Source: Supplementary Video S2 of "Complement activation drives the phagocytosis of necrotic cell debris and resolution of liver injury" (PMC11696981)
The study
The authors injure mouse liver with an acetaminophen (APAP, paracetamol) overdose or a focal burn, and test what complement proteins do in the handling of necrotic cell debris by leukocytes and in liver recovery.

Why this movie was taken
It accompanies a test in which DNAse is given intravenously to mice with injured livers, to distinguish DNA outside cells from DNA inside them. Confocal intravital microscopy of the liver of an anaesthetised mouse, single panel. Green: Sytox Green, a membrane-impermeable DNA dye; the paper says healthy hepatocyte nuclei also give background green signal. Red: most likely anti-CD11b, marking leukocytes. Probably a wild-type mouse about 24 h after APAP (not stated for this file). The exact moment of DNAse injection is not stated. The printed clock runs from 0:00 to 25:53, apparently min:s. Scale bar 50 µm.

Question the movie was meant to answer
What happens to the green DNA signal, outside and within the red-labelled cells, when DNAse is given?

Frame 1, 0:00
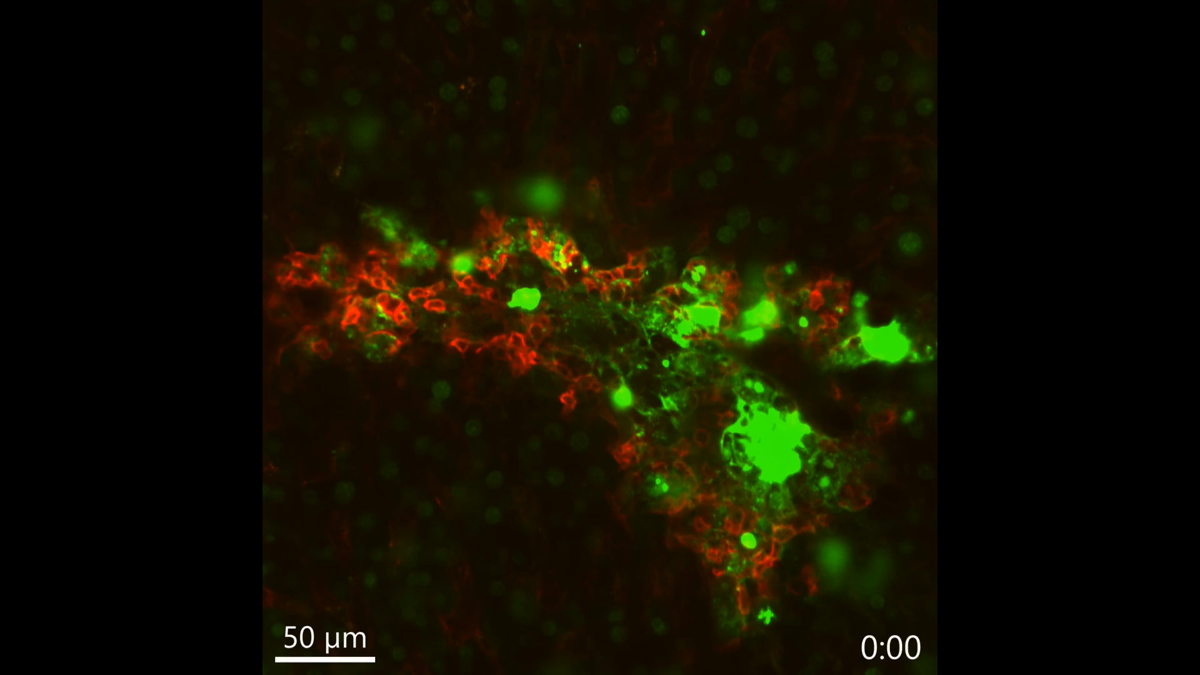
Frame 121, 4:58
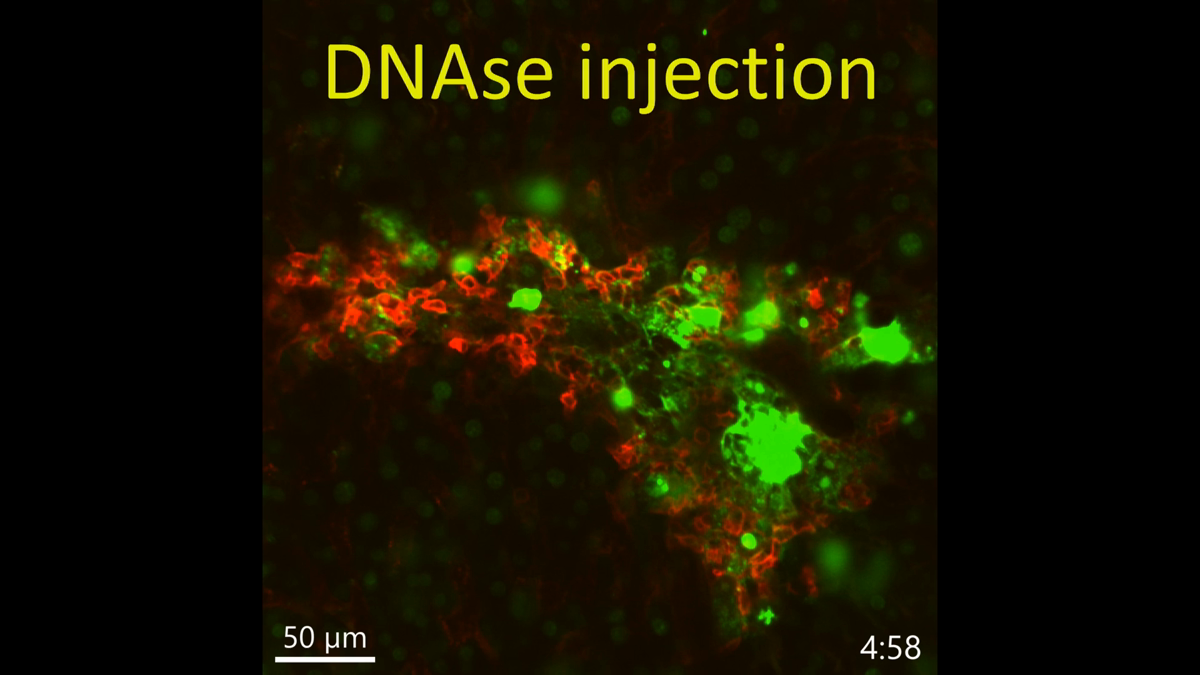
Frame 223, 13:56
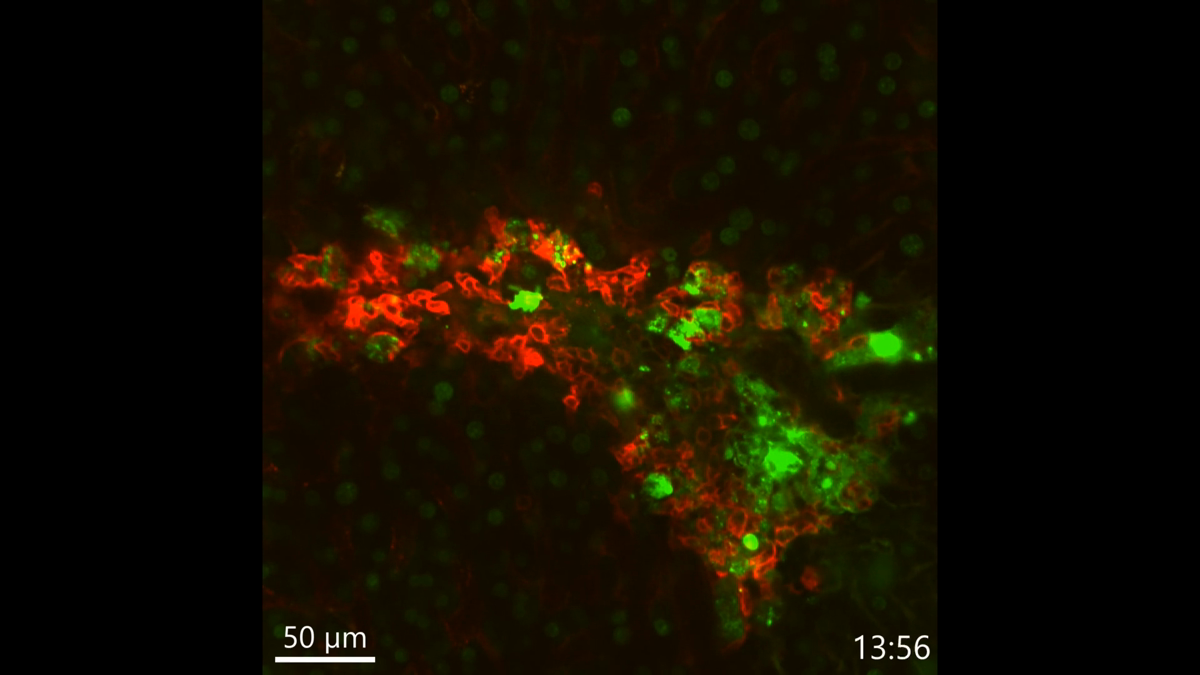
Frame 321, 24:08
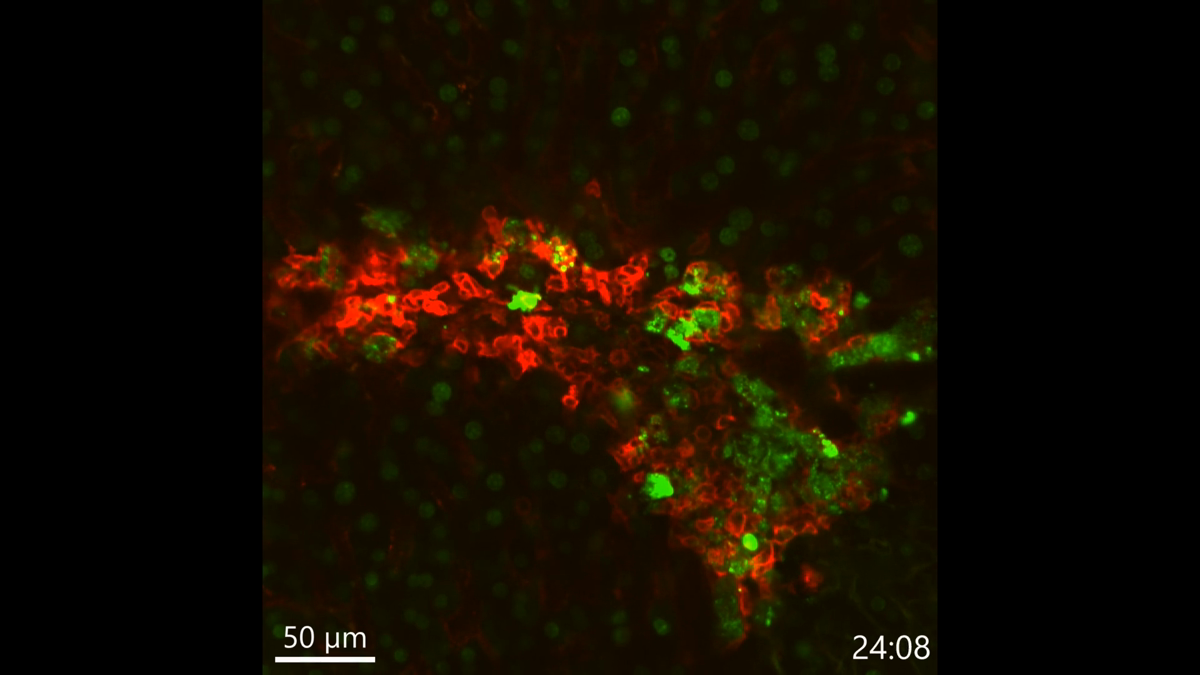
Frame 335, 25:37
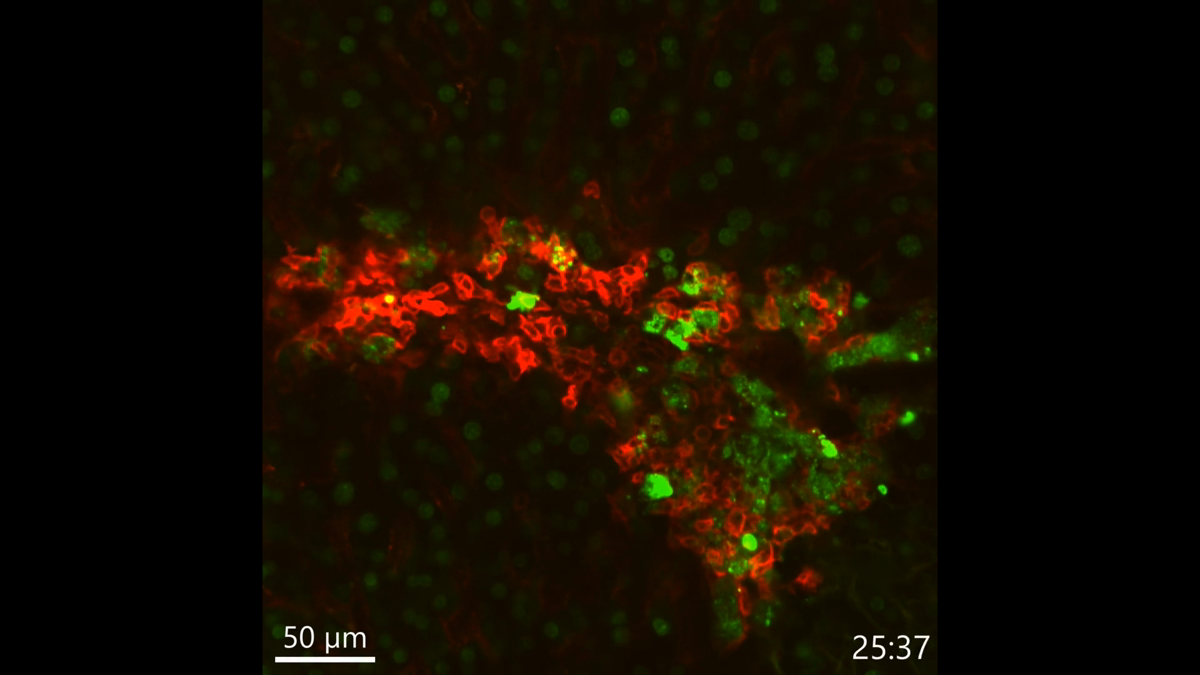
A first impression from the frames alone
One debris site gains Sytox-stainable DNA, starting before DNAse and continuing while most exposed DNA is digested. Seen: at 0:00 this site is a few small specks in haze. It is already brighter before the DNAse label, is a solid body by 11:41 to 13:56, and stays bright to 25:53, while the large mass next to it collapses. Inference: the growth cannot be started by DNAse and the DNA must be enzyme-resistant. A leukocyte or hepatocyte may be dying in real time with its membrane open to the small dye but not to the enzyme, or leukocytes may be pooling fragments. Drift into focus is the plain alternative, though neighbouring CD11b outlines stay similarly sharp.

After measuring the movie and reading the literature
One debris body brightens while nearby DNA dissolves
In one injured mouse liver given a DNA-cutting enzyme, one cell-sized body became steadily brighter with DNA dye while most exposed DNA around it vanished; why it brightened, and whether a cell was dying, was not tested.

What cannot be tested comes first. This is one body in one recording. There is no z-stack, cell marker, late second dye or vehicle control, so neither the cause nor enzyme resistance can be settled. The other two movies are not comparable, and the second half of the file is a zoom that misses the site.

What is seen is sound. Intravenous DNAse dissolves most exposed DNA, yet this body's green signal rises from 95 to 104 before the injection label and to 181 by the end, while its surround falls from 34 to 25 and the large mass from 135 to 51. Drift was corrected. The display clips bright pixels, but pixels that never clip at the end also double, 59 to 121.

Several measurements narrow the first reader's claim. The body was already a hazy, cell-sized patch. The rise before DNAse is weak, 7%, and not unique; the red channel drifts up too. Most of the gain follows the label and is fastest at 10.5-16 minutes, overlapping the collapse of the large mass. Thus an effect of DNAse on most of the gain is open. The footprint after 10.5 minutes changes by -5% to +25% depending on threshold, much less than brightness does, so the body mainly fills in, though some growth is possible.

Focus is the strongest technical rival. Tissue shifts at about 5-8 minutes, and a halo disappears as edges sharpen. Afterwards edge sharpness is flat while brightness climbs, and the surrounding red pattern remains similar, 0.91 or more. Red sharpness does creep upward, and local axial motion is not excluded.

A general redistribution of freed dye is not supported: in the collapse window 8 of 36 objects gain more than 10%, 13 lose and 15 are flat. A local version remains possible. Pooling by leukocytes is less likely because no delivery is visible.

My preferred reading, about 45%, is a dead or dying cell, or small cluster, still taking up dye before the enzyme removes its DNA. This is inference. A membrane that admits dye but blocks enzyme is not required.

The paper reports surviving vesicles, not gain at a site; the S3H image could not be viewed. The nearest opened paper used Sytox and live DNase infusion in infected liver and noted Sytox-positive hepatocytes and Kupffer cells. What remains new is one local event of a known kind.

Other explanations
1. Indirect DNAse effect (freed dye rebinding, better access, loosened chromatin), about 20%. For: fastest rise at about 12-13 min overlaps mass collapse, fastest at about 14 min; 8 of 36 late-bright objects gain >10% in that window; healthy nuclear contrast rises 31% (median of 55 nuclei). Against: 13 of 36 lose >10% and 15 are flat, so no general redistribution; about half the nuclear change is a step at 6.6-8.4 min, when tissue shifts.
2. Focus change or loss of overlying haze, about 25%. For: field shift at about 5-8 min; edge gradient 42 -> 58 and halo loss by 10.5 min; near-site green pattern correlation with the start falls to 0.74; red sharpness creeps up 0.083 -> 0.098 (0.094 at 10.5 min). Against: edge gradient is then flat at 58-61 while the body brightens; lower-left nuclear pattern stays at 0.90 or more. Local axial motion not excluded; the gradient test is limited by clipping.
3. Leukocytes pooling fragments, about 10%. For: footprint grows up to 25% at fixed level; leukocytes in the field hold DNA vesicles. Against: no visible delivery or continuous red rim.

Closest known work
Nearest: PMC4389265 (opened, passages). Same: mouse liver intravital imaging, Sytox Green, i.v. DNase during imaging; some hepatocytes and Kupffer cells are Sytox-positive. Different: MRSA infection; DNase dissolves vessel-wall DNA within 1-2 min; neutrophils not seen to take up Sytox. Left as new: one body gaining signal while neighbouring DNA is digested.
PMC6115735 (opened, passages): APAP, Sytox-positive hepatocytes, DNase treatment; no real-time gain in the passages read.
PMC11696981 (opened): source; persistence only.
PMC11294570 (opened, passages): review of DNase clearance; background.

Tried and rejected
- In-plane drift: corrected.
- Clipping as source of the gain: rejected, unclipped pixels double.
- General green gain or rescaling: not supported, 24 of 35 objects and the ring fall.
- General dye redistribution: not supported, 8 of 36 gain and 13 of 36 lose; a local effect remains possible.
- Unique pre-DNAse rise: rejected.
- My first "+5% footprint": weakened by other thresholds, -5% to +25%.
- Focus as whole cause: disfavoured, not excluded.
- A check returned nothing; rerun as a check.

